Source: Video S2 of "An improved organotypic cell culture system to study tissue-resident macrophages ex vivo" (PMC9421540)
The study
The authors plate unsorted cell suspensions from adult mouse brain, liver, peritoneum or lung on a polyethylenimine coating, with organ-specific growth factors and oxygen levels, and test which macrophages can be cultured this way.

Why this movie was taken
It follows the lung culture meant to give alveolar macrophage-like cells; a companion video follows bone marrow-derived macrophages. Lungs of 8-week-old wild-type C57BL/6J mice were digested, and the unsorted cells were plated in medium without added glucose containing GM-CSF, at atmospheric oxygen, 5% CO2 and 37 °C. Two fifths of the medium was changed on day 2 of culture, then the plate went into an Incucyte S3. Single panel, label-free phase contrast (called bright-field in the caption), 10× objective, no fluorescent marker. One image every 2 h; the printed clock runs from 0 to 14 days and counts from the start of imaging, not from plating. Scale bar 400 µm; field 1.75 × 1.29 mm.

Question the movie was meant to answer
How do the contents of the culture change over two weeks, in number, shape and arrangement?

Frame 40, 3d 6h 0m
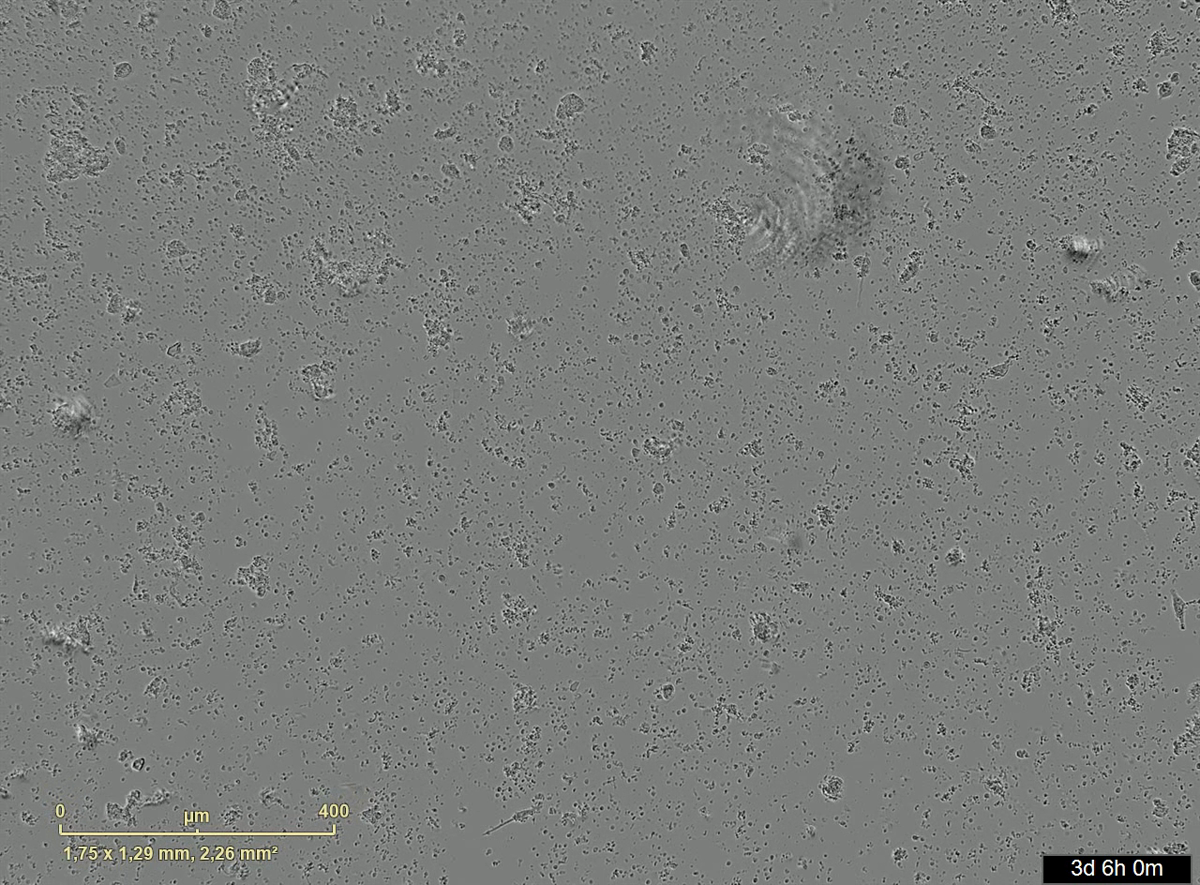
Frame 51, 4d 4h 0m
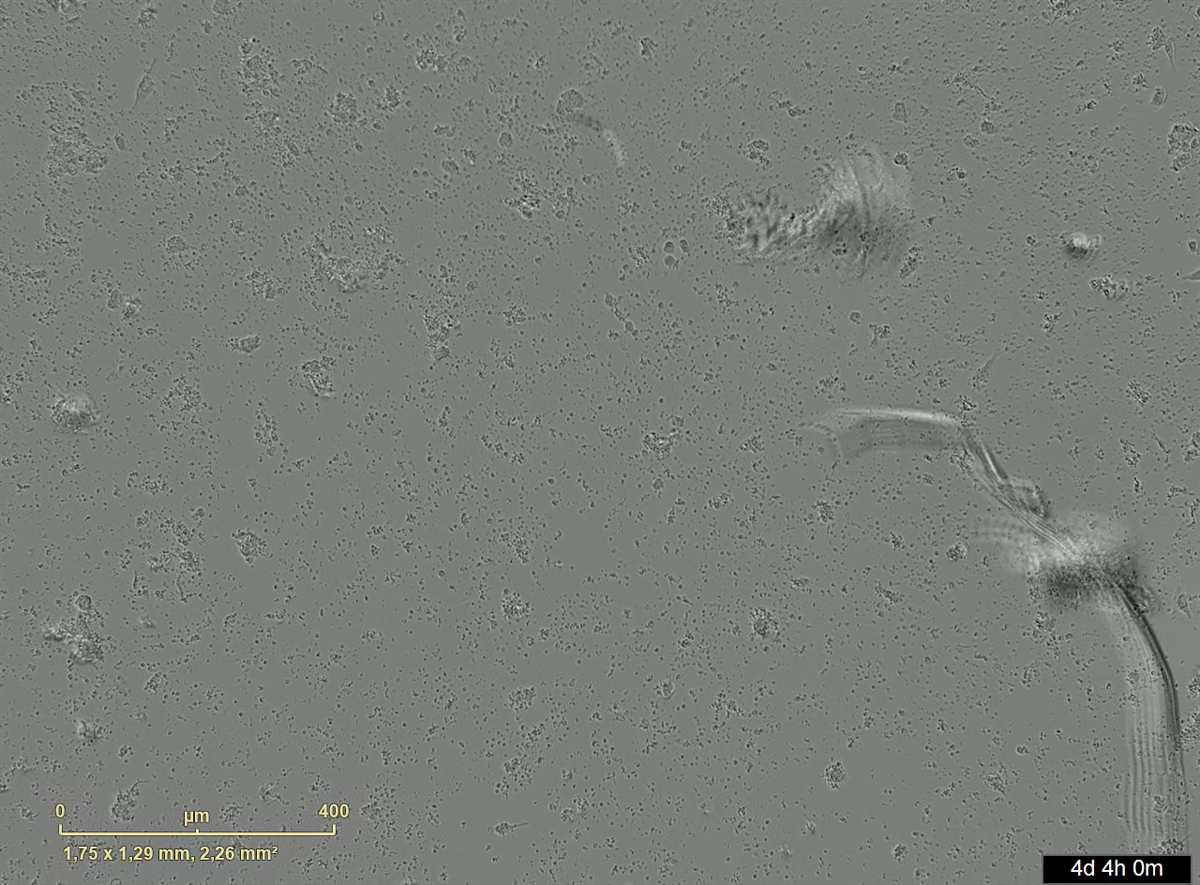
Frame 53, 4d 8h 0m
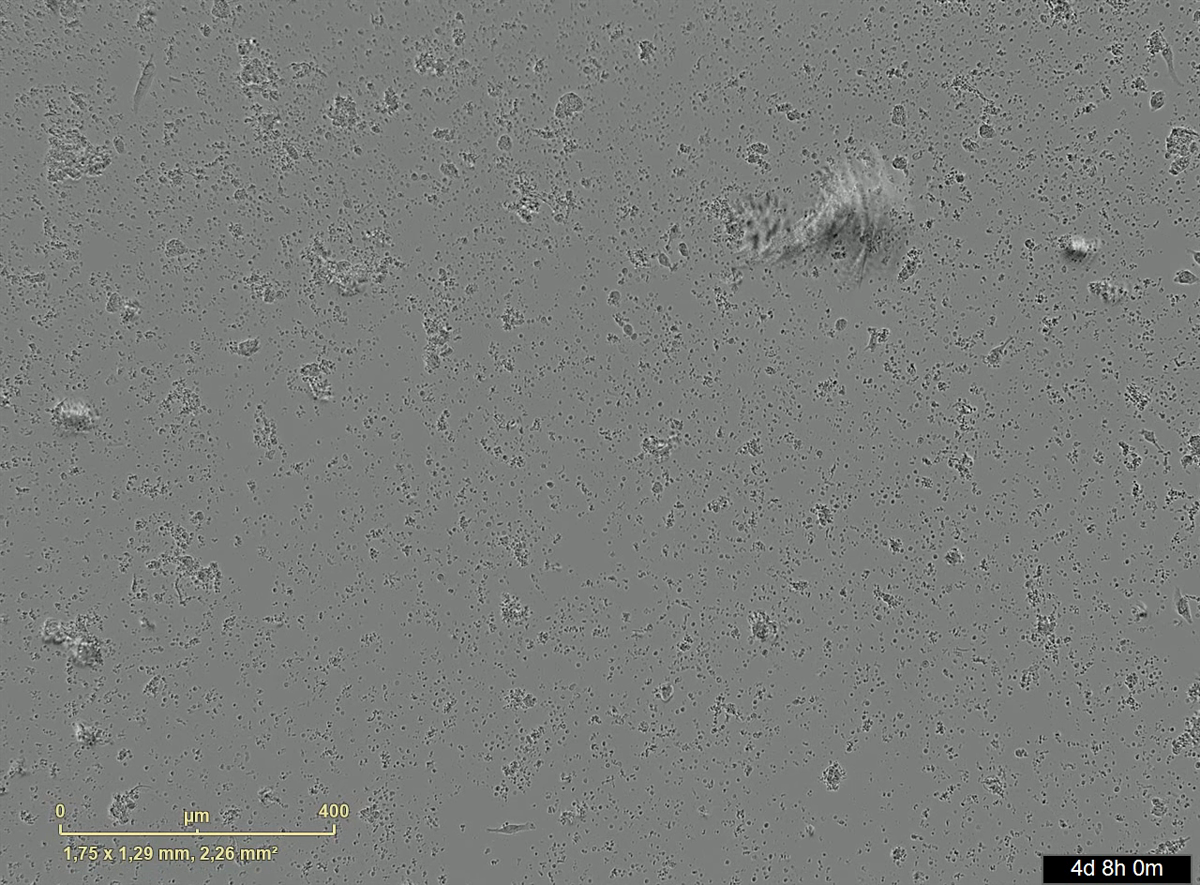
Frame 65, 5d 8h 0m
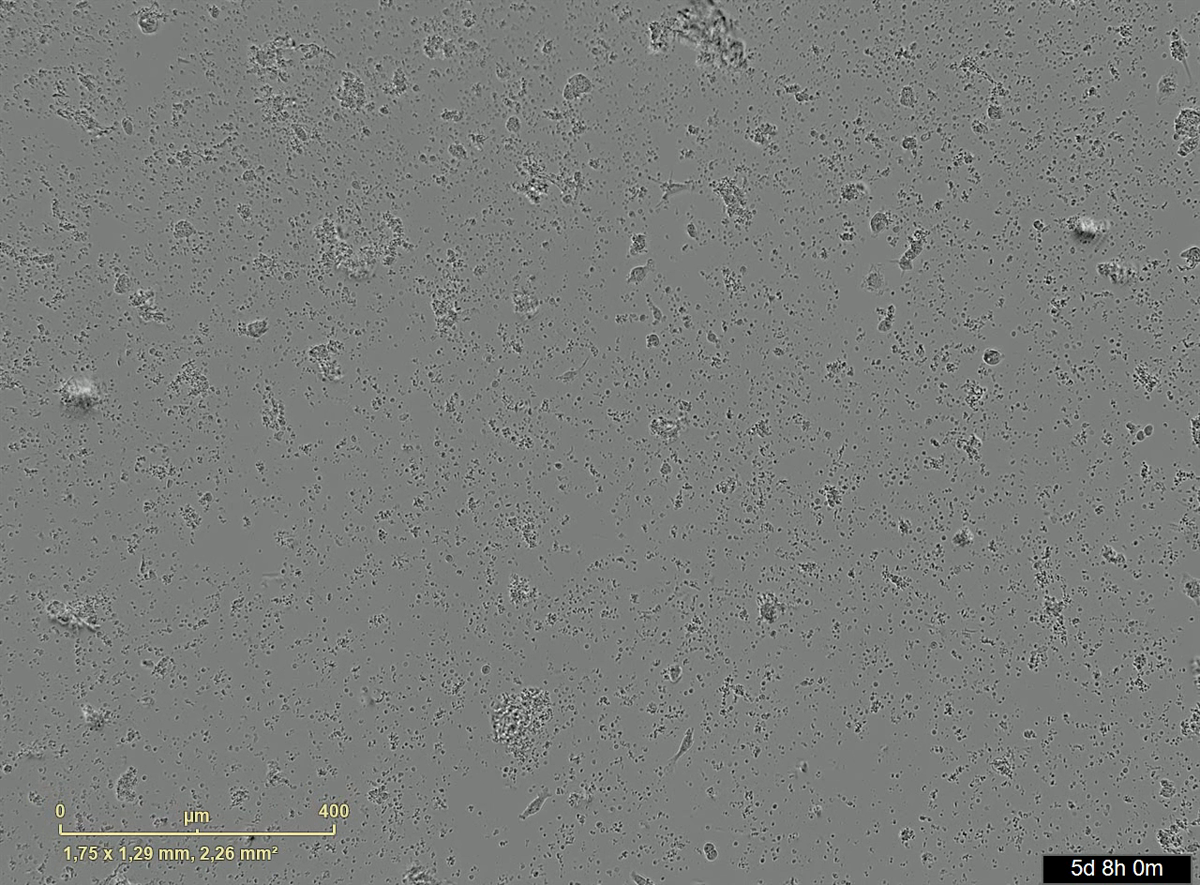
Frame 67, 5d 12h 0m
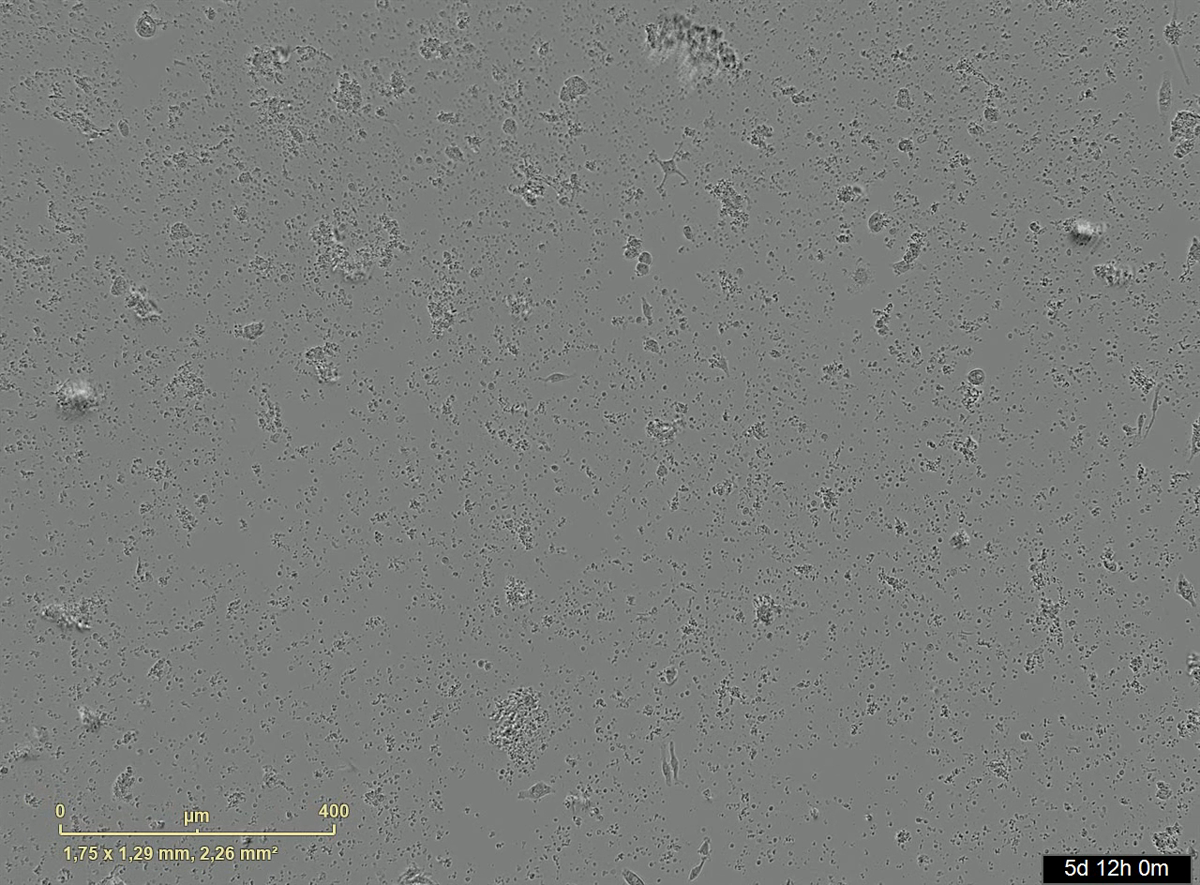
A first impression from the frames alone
The late cluster of compact cells forms where a tissue piece, then a granular mass that resolved into cells, had earlier sat. In the frames, one patch is used repeatedly. A raised tissue piece lies there from about 3d 6h to 4d 18h. A granular mass occupies nearly the same place from 6d 0h to 6d 18h and is a group of separate cells by 7d 4h. A crowd of cells is there from about 10d 18h, and it becomes the dense group of compact cells seen from 12d to 14d. The notes treat these as unrelated. Inference: tissue may have left founders or a favourable matrix there, or the mass may be a clone or spheroid that seeded the expansion, so growth need not come only from the edge. Cells spread more evenly between 8d and 9d 8h, so continuity is not shown and coincidence remains possible.

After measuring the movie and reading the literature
Late macrophage cluster overlaps an earlier clump's site
In a two-week lung culture, the late crowd of compact cells lies where a clump of cells had earlier sat, but most of that clump had left by day 8, and the crowd seems to have grown from a few later cells through both local division and arrivals.

Two tests limit this report. Cells could not be followed without a break from the mass to the cluster at 2 h intervals, and division-like births were no commoner in the cluster core than in 81 control discs (11 of 200 detections).

The places do coincide. After registration, the final density peak lies 55 µm from the centre of the earlier mass. The mass site is in the top 3% of the right half for late cell density, but only the top 9% of places at the same x. It is one site, chosen afterwards.

The three episodes are not one continuous story. The tissue piece had left by frame 60. The mass appeared abruptly between frames 72 and 73 while a raised aggregate elsewhere changed or left; I infer that it landed, perhaps joined by local cells. It opened into cells from frame 85. By frames 97-101 most of its rounded cells had moved up and left, and two detections remained at the future core at frame 98.

The cluster then built up from few cells: 3 detections at frame 104, 10-13 at frames 132-133. One division is well resolved, at frame 101. About seven more doublets look like divisions, against about four probable arrivals. These are by-eye counts of ambiguous events. The three early compact cells are not a shown clone, since only two come from the frame 101 division. The core gained 2.7-fold while the right edge gained 1.6-fold, and linked entries across its boundary were few. But its cells moved no less than others. Local division together with retention is therefore my preferred reading, at about 60%; arrivals from the dense right side, which held the highest density until about frame 132, remain a serious rival.

The reader is right that growth need not come only from the edge. The further step, that tissue or the mass supplied the founders, is not shown. A cell beside the mass occupied the spot of the later dividing cell, but it was first seen outside the mass. None of two other tissue or aggregate resting sites ended above the field median, and in the bone marrow movie foci expand without tissue.

The paper already says that the cells 'proliferated in clusters' in this video; Figs 1 and 2 and Suppl. Fig. 1 add no spatial origin. Local expansion of residual microglia is known, as is lung macrophage growth with stromal cells. What is left as new is one unexplained overlap. Labelled fragments and faster imaging would test it.

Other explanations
Shares overlap because a founder may come from any source.
1. The mass seeded most of the cluster. For: sites 55 µm apart, candidate founder beside the mass. Against: 2 detections left in the core at frame 98, rounded group gone up-left. About 10% as main source; about 30% for at least one founder.
2. The tissue piece left founders or matrix. For: footprints overlap. Against: no cell group at frame 60; the tissue site itself is only at the 82nd percentile of its x-band; 0 of 2 other resting sites ended above the field median. About 5%.
3. Arrivals from the dense right side. For: density peaks at x 1100-1110 until frame 132, about 4 arrivals by eye, no excess of division-like births in the core. Against: low linked entry (0 or 4 of 200), faster gain than the edge, doublets. About 30% as main source.
4. Coincidence of place. Top 3% of the right half, top 9% of its x-band, n=1, post hoc. Not excluded; about half.
5. Registration error: excluded, about 2 px against a 38 px offset.
6. Focus or detector change: frames near 106-113 have low contrast, so the 2.7-fold may be overstated; same-frame discs and by-eye crops still show growth.

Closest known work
Nearest: PMC9421540 (opened, source), 'proliferated in clusters' in this same movie. Left over as new: only that one cluster overlaps a landed clump, n=1, cause untested.
PMC12384364 (opened): time-lapse of residual microglia dividing and repopulating; same kind of local expansion, other organ, no clump.
PMC6749721 (opened): resident macrophages of lung and other organs propagate with stromal cells and hardly without; similar niche idea, no site tracking in the passages read.
PMC8468995 (opened): lung macrophages propagated with lung fibroblastic cells; similar shapes, no origin tracking in the passages read.
PMC10046189 (opened): same method, uterus.
PMC5798839 (opened): cultures of alveolar macrophages from resected tuberculous lung; related only as cells from tissue.
PMC7441521, PMC9688429 (search result only): alveolar macrophages can proliferate.

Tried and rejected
Simple frame-to-frame registration, replaced by the checked chain. First cell detector swamped by debris, replaced. Continuity from tissue to mass: rejected, 26 h gap. Single-clone origin of the three-cell column: withdrawn after closer crops. 'Unusually stationary' core cells: withdrawn, steps match 81 control discs. Enriched division-like births in the core: not found. Mass-to-cluster tracking: not possible at 2 h intervals.

